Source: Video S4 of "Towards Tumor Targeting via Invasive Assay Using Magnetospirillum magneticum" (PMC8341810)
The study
The authors culture the magnetotactic bacterium Magnetospirillum magneticum AMB-1, which contains magnetosomes (magnetite crystals), and test whether small electrical coils can control where it goes, alone or after co-incubation with Chinese hamster ovary (CHO) cells.

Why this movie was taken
It is the recording with AMB-1 only, without CHO cells. A drop of sample sits in the centre of a 35 mm petri dish with three vertical solenoid coils (A, B, C; about 3 mm wide, 5 mm long, 7 mm apart), driven at about 1 A by a programmable chip and switched during filming. It is viewed with an inverted light microscope; no fluorescent marker is described, so the colour reports nothing. Single panel. The legend places coil A at the top at the start; at about 54 s the view is moved to lie between coil B (bottom) and coil C (top). No clock or scale bar is seen in the two frames supplied; magnification is not stated for this movie.

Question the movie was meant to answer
Does the movement of AMB-1 cells change when the surrounding magnetic field is changed, and if so, how?

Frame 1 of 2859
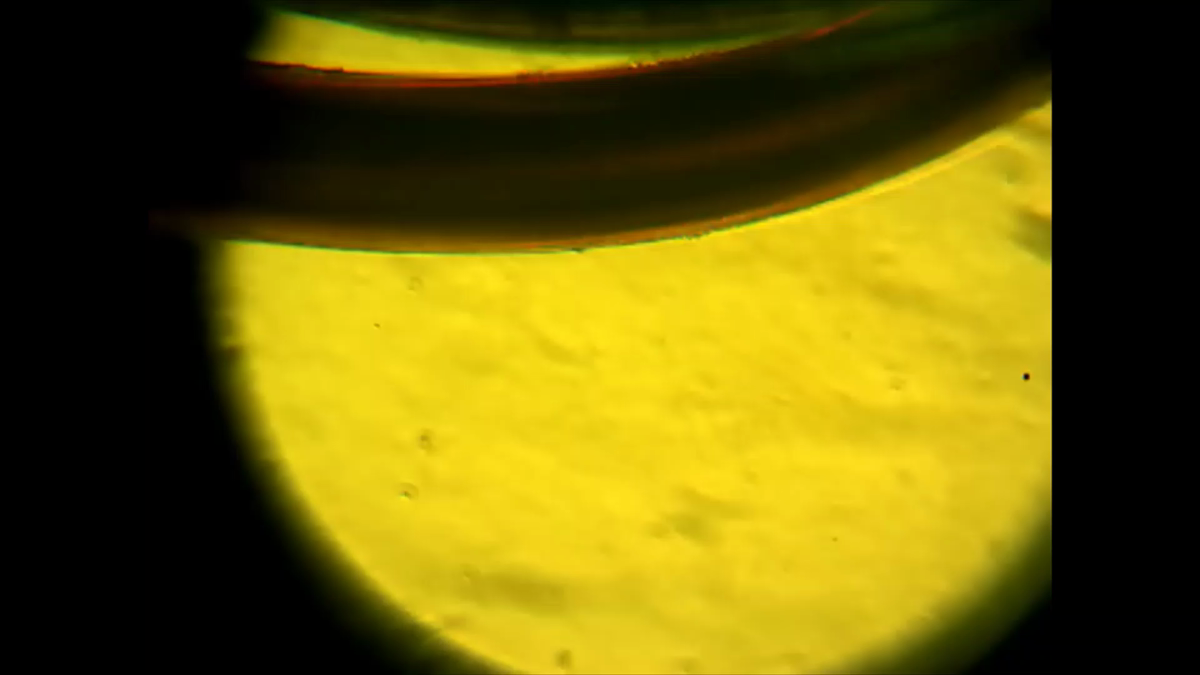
The system is a suspension of *Magnetospirillum magneticum* AMB-1, a helical bacterium a few micrometres long that lives where oxygen is scarce. From other work, each cell carries magnetite crystals in membrane-bound magnetosomes, strung in a chain along an actin-like filament of MamK (PMC5550748). The chain acts as a compass needle: a field twists the cell into line passively, even a dead one, while rotary flagella at the two poles supply the thrust. Oxygen sensing biases which way cells swim along the field line, and AMB-1 often swims in both directions. Switching the coils therefore asks whether cells reorient and travel along the new field. A steep gradient close to a coil could also pull on them directly, and current-driven warming could stir the fluid, so drift alone would not prove steering.

At the start, the bacteria have open fluid beside coil A, whose curved dark edge borders the drop; the authors' legend says this coil is already on, so the movie opens without a field-free baseline. Small specks are scattered sparsely, with no obvious accumulation against the coil. Judged against the 3 mm coil, a single cell would be near the limit of visibility, so the larger ringed specks are probably clumps, debris or dust in the optics. One still frame shows neither swimming nor alignment.

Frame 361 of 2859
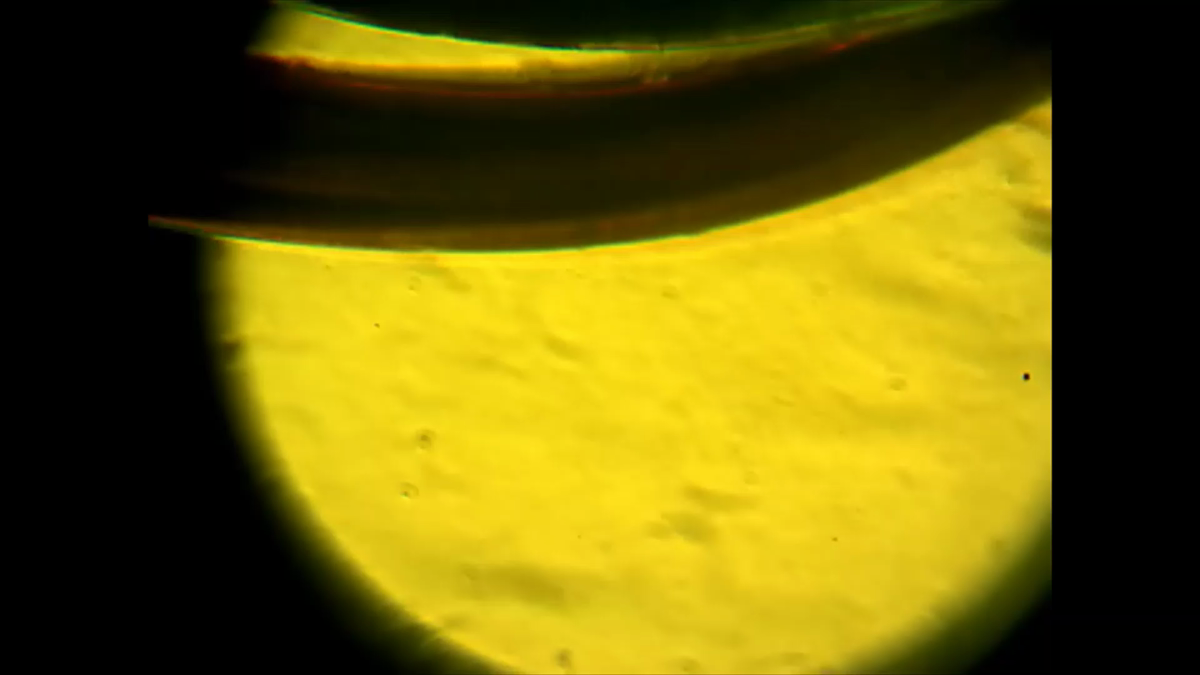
The particles suspended in the AMB-1 drop are already streaming toward coil A, and this is a collective movement. Faint, mostly blurred specks advance steadily through the open fluid while the sharp ringed specks and small dark ones hold their places; nearly every particle that can be followed (66 of 70) gains on the coil. Their paths slant, more strongly on one flank than the other, so neighbours share a heading but the field as a whole does not move rigidly. Particles fade at the rim and no band builds up there, so they probably pass under it or leave focus.

If the coil's edge is the rim of a 3 mm coil, the median pace is roughly 40 µm per second, within the range of AMB-1 swimming in other work (44 ± 14 µm per second, PMC11293504). Speed alone therefore fits cells swimming along field lines. It fits a warming-driven or other current just as well, because the moving specks are probably clumps or out-of-focus debris several times larger than a cell, and such bodies travel at the speed of the fluid. The specks that stay put are stuck to the dish or lie in the optics, so they cannot rule out flow. The legend has coil A on throughout, so there is no change of field here to test the cause.

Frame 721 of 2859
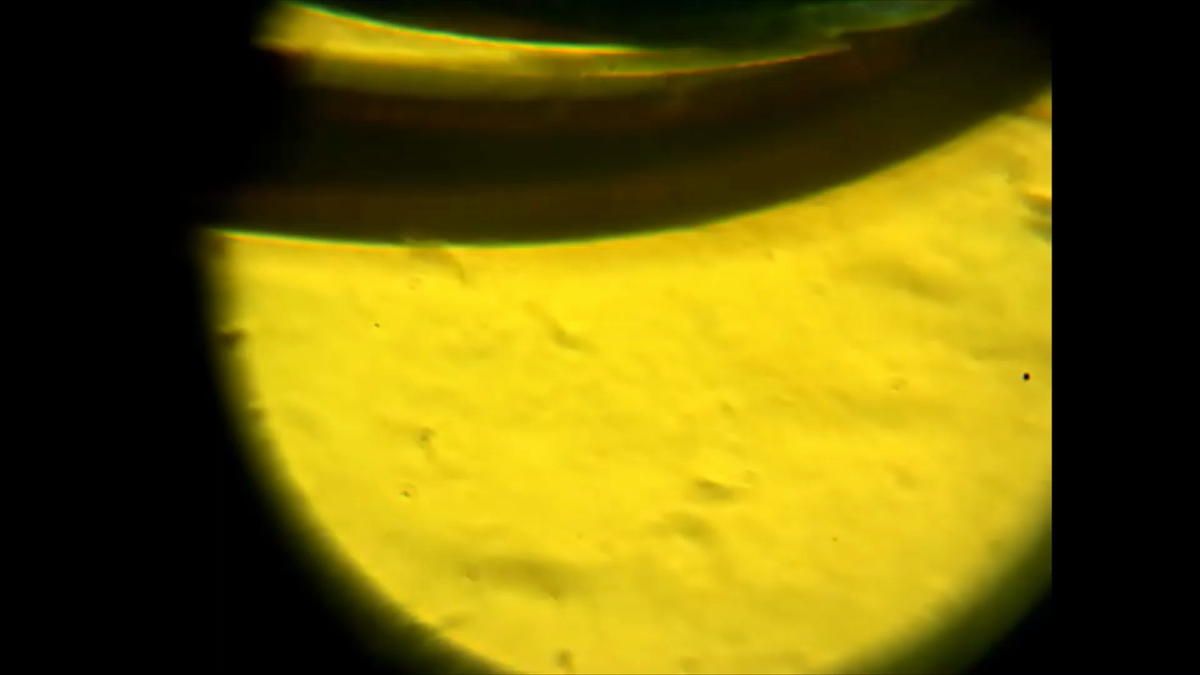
The suspended particles in the AMB-1 drop keep streaming toward coil A, so the coilward transport is sustained rather than a brief response. Of the particles that can be followed, 59 of 63 approach the coil, at nearly the same pace as before (roughly 40 µm per second). Their shared heading has changed: paths that slanted strongly toward one flank now run more nearly straight at the coil. Several reach the rim and are lost there without piling up.

A steady heading set by one constant coil would not be expected to swing, so either the current in the fluid is evolving or a different depth has come into view, where the direction differs. Focus is indeed changing: a dark smudge by the coil's edge grows more distinct in place, and oblique streaks well away sharpen with it, so the smudge is refocusing and not bacteria gathering.

An upright solenoid should send much of its field vertically near its end, so aligned cells might be expected to swim partly through the depth of the drop. The visible travel across the dish is therefore not a simple readout of the field lines. With cell bodies unresolved, swimming and carriage by flow cannot be separated.

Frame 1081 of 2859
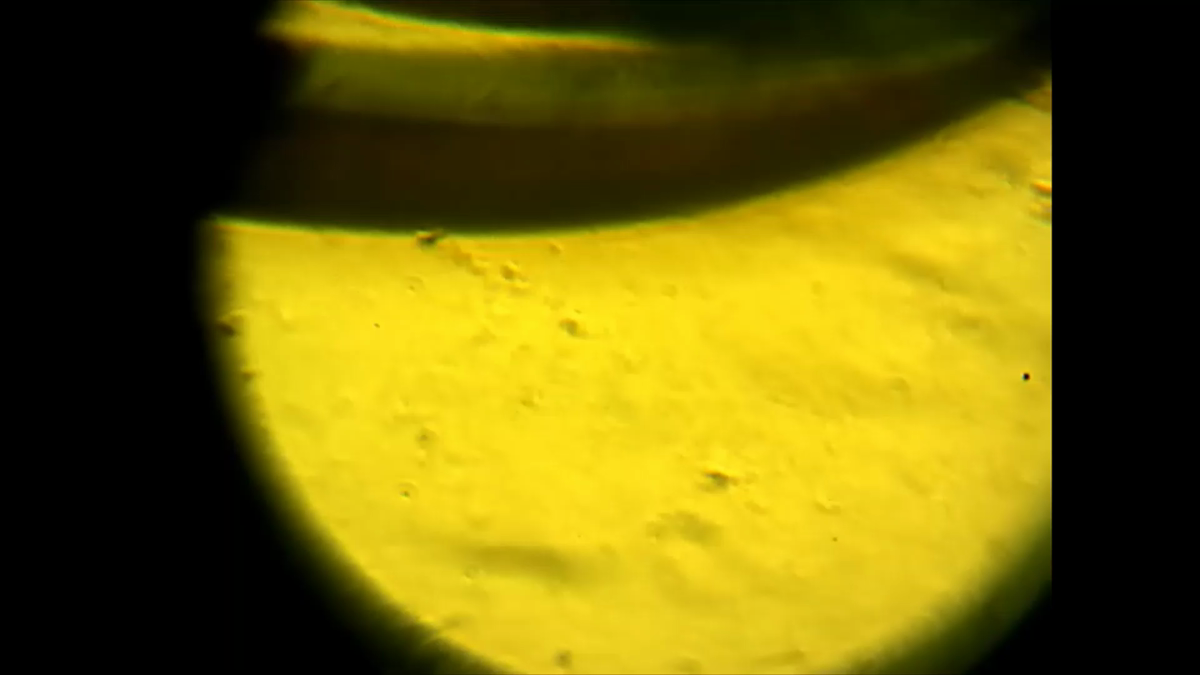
The AMB-1 drop now shows its coilward traffic more plainly, as small compact particles come into focus among the blurred ones. Every particle that could be followed (73 of 73) approaches coil A, on nearly parallel paths at roughly 35 µm per second. The common slant has passed through straight-in and now leans the opposite way from the start. Small and blurred particles moving together like this would fit a current carrying everything suspended in it; a population swimming along shared field lines would also run parallel, but AMB-1 swims either way along its axis in other work (PMC11293504), and no opposing traffic is seen.

Stationary material also sharpens. The smudge touching the coil resolves into a compact dark particle, and the oblique streak beside it into a short row of grains. They emerge where blurred marks already lay, and their slight shift coilward matches that of the coil's edge, so this is refocusing and not recruitment. These grains are probably clumps of bacteria, precipitate or debris stuck to the dish. In other work magnetic particles can link into chains along a field, so the row is tempting, but nothing is seen joining it. Moving particles pass the grains without visibly slowing or attaching, so the grains do not report the transport around them.

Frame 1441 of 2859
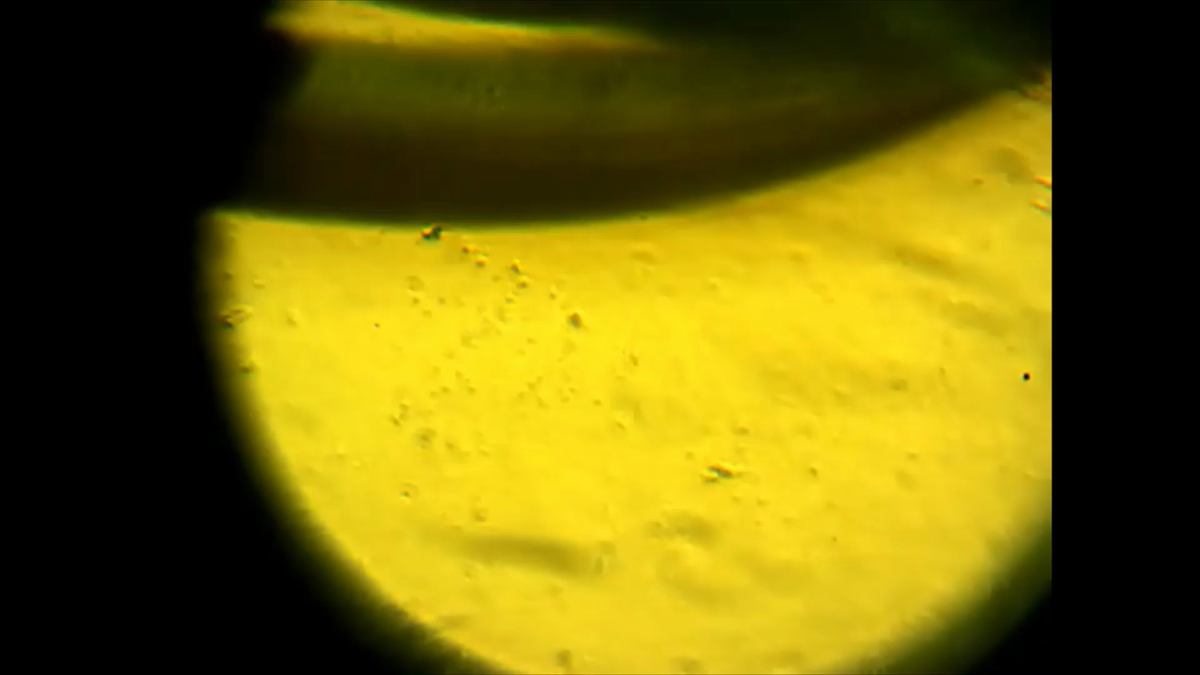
The suspended particles in the AMB-1 drop continue to stream toward coil A while a second, stationary population comes into view. All 116 particles that could be followed move coilward on parallel paths, at roughly 33 µm per second. Fine specks and broad blurred ones share one heading, which suggests a common carrier such as flow, though a shared field direction could also produce it. In the strip of fluid seen beyond the coil's dark rim a few particles appear to move with the same slant, so the stream does not seem to end at the rim, and nothing piles up against it.

The stationary population is a loose patch of fine grains near the coil. It emerges as a faint trail leading away from the rim, then sharpens and spreads. Grains also become more numerous in open fluid away from the patch, so refocusing onto the dish probably explains much of the increase, although the passing particles could be feeding it by settling. If the grains are AMB-1, they are probably small aggregates or cells held on the glass, which could feel magnetic torque yet not travel.

The clumps shift slightly along with the coil's edge, without net attraction. Several ringed specks do not shift with them, so those probably lie in the optics.

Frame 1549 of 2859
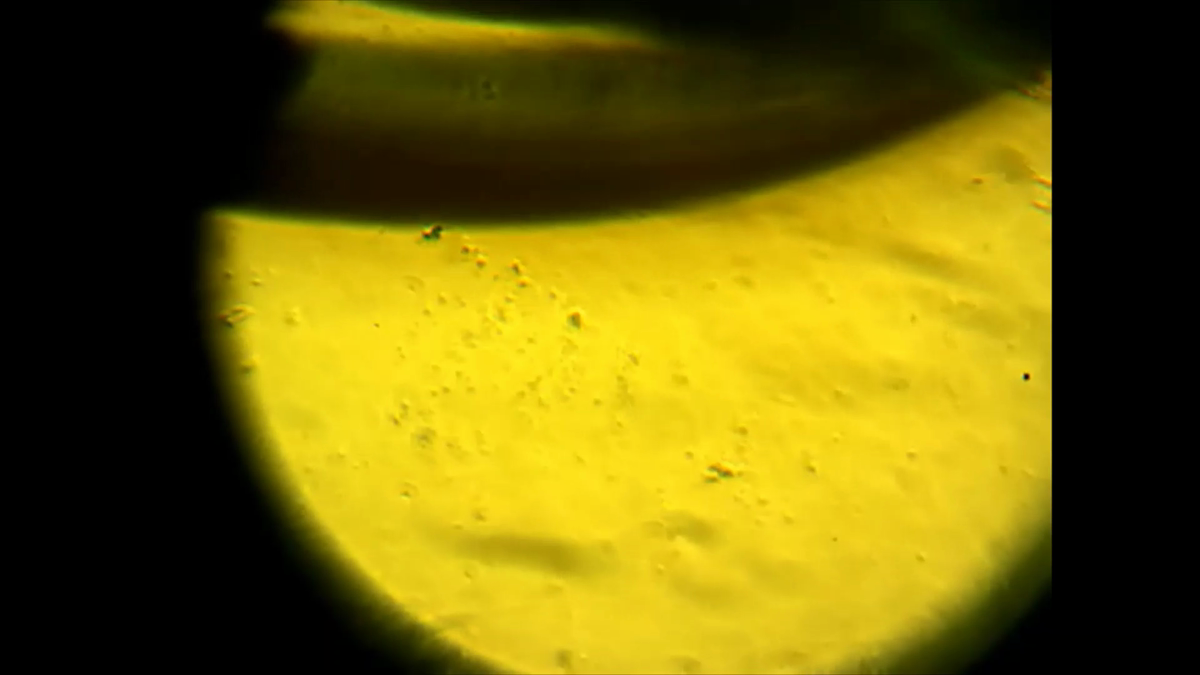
The AMB-1 drop keeps both its populations: particles streaming past, and a patch of grains that is filling slowly. All 42 particles that could be followed move toward coil A on parallel, slanted paths, at roughly 27 µm per second, somewhat slower than at the start. As the plane in focus now holds grains on the dish, the slowing could reflect fluid lagging near the glass; free swimmers would not need to slow for that reason.

Over the same interval the large clumps keep their sharpness and grains do not increase in open fluid nearby, yet the patch gains some, mostly among those already there. Refocusing alone therefore explains the gain less well than before, and some grains are probably settling out of the stream. No single particle is seen to stop and join, so arrival remains an inference.

The grains do not build up against the coil, and particles do not travel faster close to it, both of which argue against simple magnetic pull toward its edge. Settling from a current, or cells swimming down vertical field lines and collecting at the glass, would fit. If the grains are AMB-1, they are probably small groups. The legend has coil A on throughout, so a response to switching is not tested here.

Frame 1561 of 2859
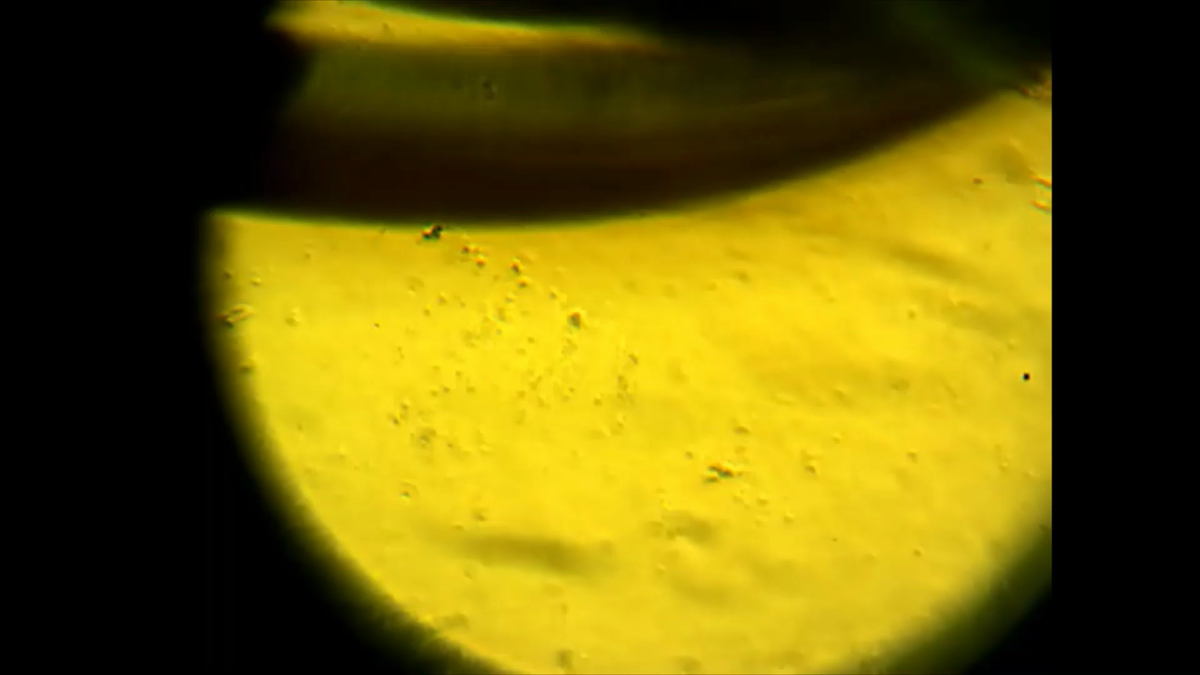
The suspended particles in the AMB-1 drop keep moving toward coil A through this very short interval. The advance is small, about a speck's own width, because less than half a second passes, but all 19 particles that could be followed across it move the same way, at the pace and slant already established. The settled patch, the large clumps and the coil's rim hold still, so these are free particles in the fluid passing over material stuck to the dish.

Marks that seem not to move are thus no evidence against transport; they belong to the stationary layer. The coil's body darkens in steps here while the specks keep the same course, so the lighting or exposure has probably changed, and some faint marks appear or fade for that reason and not because bacteria arrived or left. Individual AMB-1 remain unresolved, and the unchanged drift shows no new response to the field.

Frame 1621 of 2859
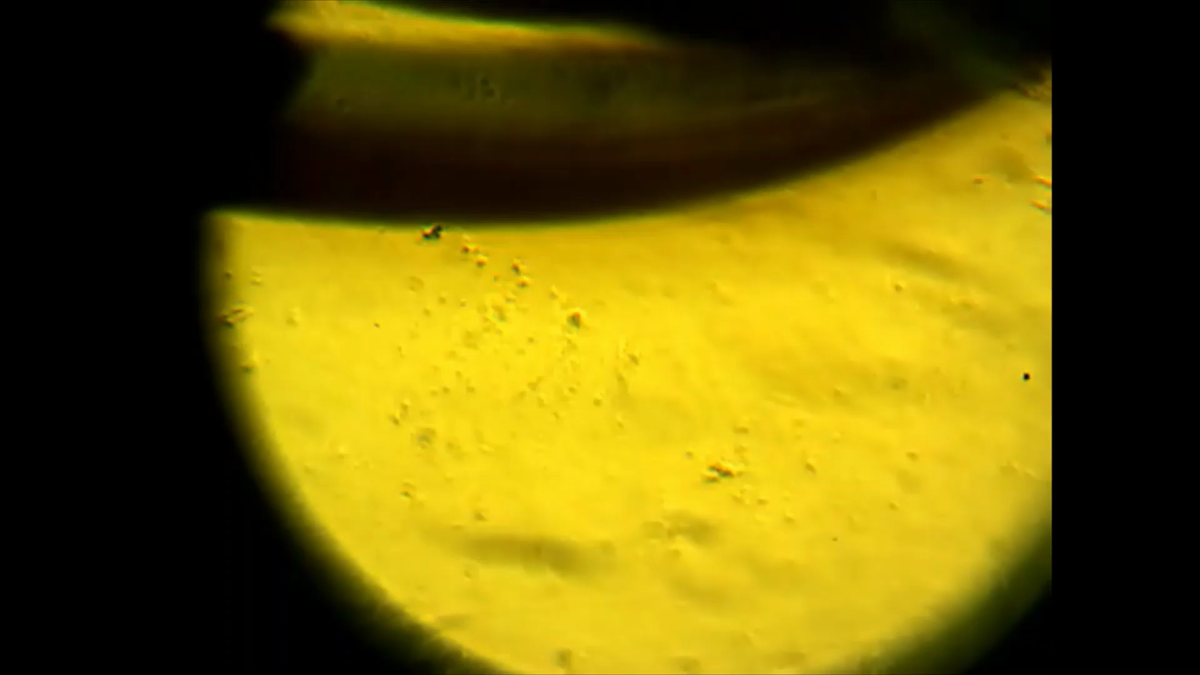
The stream of particles toward coil A carries on unchanged in the AMB-1 drop. Every particle that could be followed (25 of 25) advances coilward in small successive steps, on roughly parallel paths slanting the same way, while the large clumps, the grain patch and the coil's rim stay put. The median pace is roughly 25 µm per second if the rim belongs to a 3 mm coil.

The fixed clumps are probably stuck to the dish, so they cannot rule out a current in the fluid above. Shared direction fits cells swimming along field lines, aggregates pulled up the field gradient, or warming-driven flow. Pull is the weakest of these: over this whole stretch beside coil A, particles close to the rim are no faster than those farther out, and most slow slightly as they go, whereas a pull should strengthen on approach. A pace well inside the AMB-1 swimming range keeps swimming possible, but uniform travel of particles of different sizes suits flow better. Neither cell bodies nor turning is resolved, so directed transport is plain and magnetic steering is not shown.

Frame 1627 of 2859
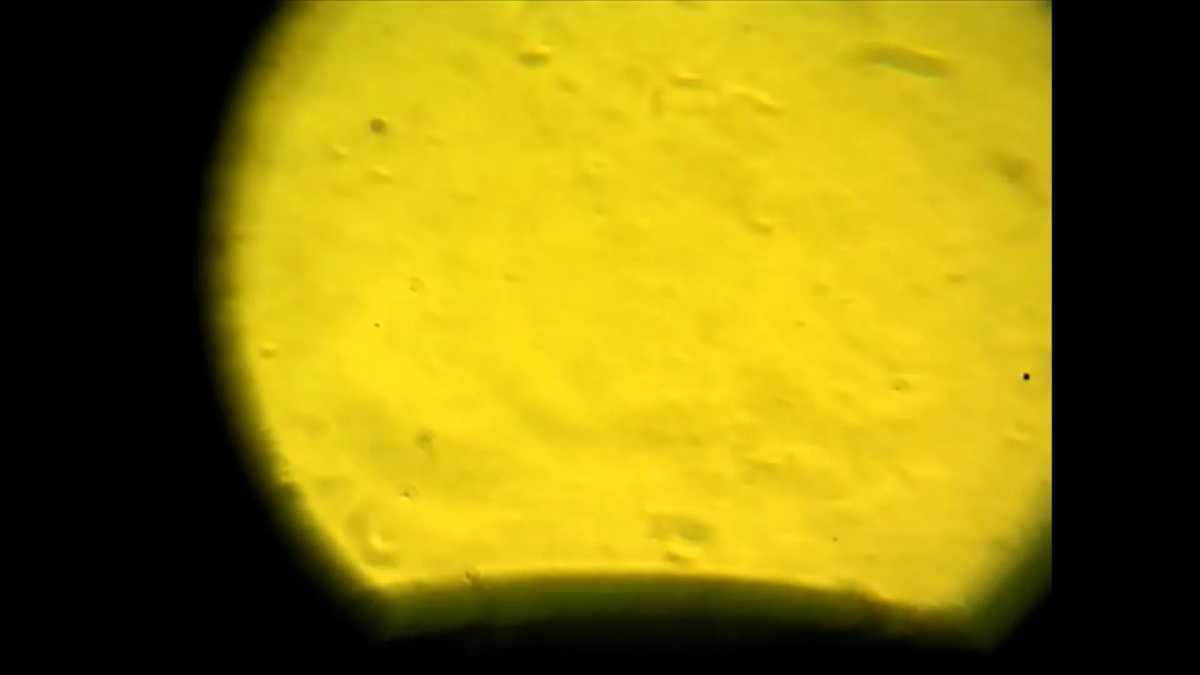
The AMB-1 drop is now seen at a different site, so the loss of the grain patch and its clumps is not dispersal by the bacteria. The switch is abrupt and fits the planned move to between coils B and C: coil A is gone, coil B's curved edge borders the fluid on the opposite side, and coil C is not in view. It ends the record of coilward travel at coil A, and the time skipped is unknown. According to the legend, coil B alone is on at this point.

Several ringed and dark specks keep exactly their positions across the move, which confirms that they lie in the optics and not in the drop. The fluid here holds few distinct grains and no build-up against coil B, though focus may differ. Several streaks slant alike, but against a 3 mm coil they are far too large to be single aligned cells; they are probably blurred debris or marks on the dish. This frame is a new baseline.

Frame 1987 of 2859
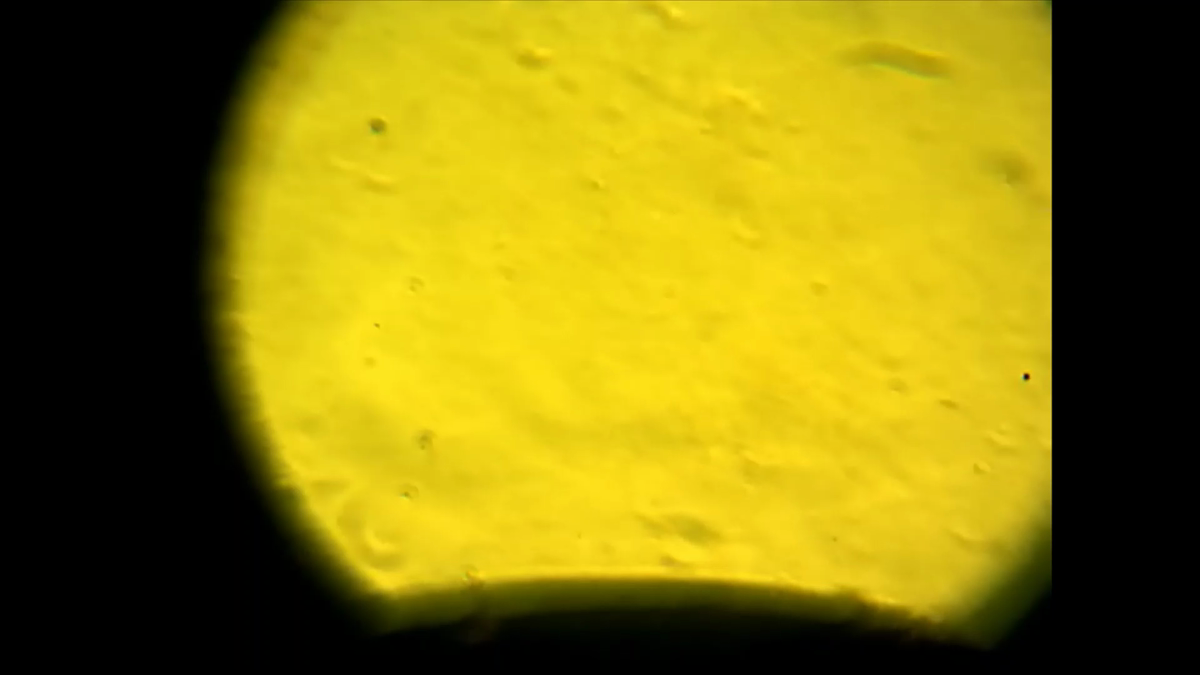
The particles between coils B and C converge on a zone in the fluid a short way in front of coil B, instead of all heading for the coil. Those in the half of the view far from coil B move toward it, those nearer its face mostly move away from it, and those on one flank move inward at about 30 µm per second if scale is unchanged. A compact speck on the other flank creeps inward to meet them at about a third of that pace. Opposed motions therefore belong to one pattern. Particles meeting from all sides in this plane must leave it in depth, as in a rising or sinking current; their steady, mostly straight travel suits this.

The legend has coil B alone on until about 59 s, then coil C as well. Movement toward coil B before 59 s is real only for the far half; the particles that can be followed closest to coil B already move away, although a few faint ones in the middle may approach it. After 59 s the convergence continues with the same centre and pace, so switching on coil C produces no clear change. That weakens a simple reading as attraction first to one coil and then to both.

The large smudge by coil B changes outline without travelling, so refocusing is likelier than recruitment. AMB-1 bodies remain unresolved.

